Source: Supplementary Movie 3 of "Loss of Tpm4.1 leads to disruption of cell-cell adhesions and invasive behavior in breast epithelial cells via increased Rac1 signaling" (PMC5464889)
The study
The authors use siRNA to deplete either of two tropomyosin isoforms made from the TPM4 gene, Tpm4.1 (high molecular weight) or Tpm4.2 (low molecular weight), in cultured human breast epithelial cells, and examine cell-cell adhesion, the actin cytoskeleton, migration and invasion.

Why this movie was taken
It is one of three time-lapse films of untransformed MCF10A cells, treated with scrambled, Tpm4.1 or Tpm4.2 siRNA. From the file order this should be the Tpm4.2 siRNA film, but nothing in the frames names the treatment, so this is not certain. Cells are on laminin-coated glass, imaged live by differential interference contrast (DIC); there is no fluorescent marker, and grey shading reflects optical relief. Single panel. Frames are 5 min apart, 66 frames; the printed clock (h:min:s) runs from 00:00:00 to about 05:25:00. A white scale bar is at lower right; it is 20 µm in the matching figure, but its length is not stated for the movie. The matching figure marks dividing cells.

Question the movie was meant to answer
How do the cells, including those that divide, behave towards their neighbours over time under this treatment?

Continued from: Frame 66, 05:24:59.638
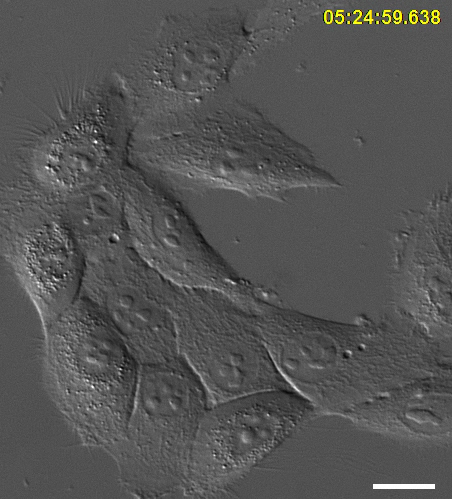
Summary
MCF10A cells balance three forces: actin-driven protrusion, actomyosin contraction, and adhesion to laminin and to neighbours. Two probable daughters begin the film rounded and joined at a narrow neck. They flatten by 0:10, show nuclear outlines by 0:20, and are wedged between neighbours by 0:50. They can be followed to the end. The lower daughter protrudes into space freed by the elongated cell from about 1:20, the sisters' border sharpens by 2:00, a dark line and small pocket appear along it (3:15–4:55), and it closes by about 5:05. They stay adjacent, their nuclei about 27–35 µm apart from 1:35 (if the bar is 20 µm). The rest of the interior mostly holds together. The margins keep remodelling: the outer edge alternates between smooth concave arcs (0:20, 0:50, 3:05–3:20) and ruffled lamellae (0:30–0:40, 1:10, 2:00, 3:30). The upper-left tether fails by 0:25, but a cell that is probably the lost partner crawls back by 2:00. The elongated cell's bridge to the outlying cell breaks at 2:20–2:25, its tail collapses by 2:50, and its nucleus travels about 60 µm between 1:35 and 5:25, against 7–20 µm for daughters and interior cells. The lowest cell crawls along the island until about 4:45, then reverses and loses most contact with the cell ahead by 5:10. At 5:25 the outer side is contracting, and the first newcomer has pulled its broad sheet back to retraction fibres.

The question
The movie answers partly. Interior cells stay apposed (2:35, 4:00, 5:25), while marginal cells repeatedly make, stretch and break contacts (0:20–0:25, 2:20–2:50, 5:10). The daughters respread among their neighbours, are not expelled, and remain side by side for over five hours, although gaps open beside and between them. This is a single division already in late cytokinesis, and no cell visibly enters mitosis, so rounding and furrowing against neighbours cannot be judged. DIC shows apposition, not junction composition.

The companion films help, if file order gives their treatments. In the probable scrambled film a cell rounds and divides within its island (0:15–0:40), its daughters respread and lie side by side by 2:15, and marginal cells also stretch and break threads (4:35–4:40). In the probable Tpm4.1 film, cells are scattered, and rounded cells and daughters lift out of focus (0:50–1:45). This film's cohesion resembles the first far more than the second. Its loose margins therefore look like ordinary MCF10A behaviour rather than a sign of Tpm4.2 loss, but one field per treatment cannot prove that.

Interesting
1. The outer margin switches repeatedly between taut arc and lamella, often within 10–30 minutes. In other cells RhoA activity rises before retraction and Rac1 before protrusion (PMC8942371), and epithelial gaps close by crawling at convex edges and purse-string contraction at concave ones (PMC12527913). I am sure of the switching, not of the cause or of a regular period. Edge kymographs with RhoA and Rac biosensors, with and without a ROCK inhibitor, would test it.

2. The elongated cell's tail stays lodged for at least 20 minutes after its bridge breaks, then collapses within about 5 minutes, and a knobbly clump remains on the island's margin, against the lower daughter. The cell may have shed membrane or adhesion material onto its neighbour. I am moderately sure of the clump and unsure of its origin. Membrane, paxillin and E-cadherin labels would identify it.

3. The daughters' own border is the interior contact that loosens most visibly, with vesicle-like bodies at its inner end, before it closes again. New sister junctions may mature slowly, or one daughter may simply overlap the other. I am sure of the line and pocket, not that it is a true gap. E-cadherin imaging after division in control and depleted cells would tell.

4. Granules crowd around the nuclei of several marginal cells but are sparser in most interior cells (2:35, 5:25). They could be lysosomes or lipid droplets linked to stress or migration, or just more visible in thicker cells. My confidence is low. LysoTracker and a lipid dye, scored against position and cell height, would decide.

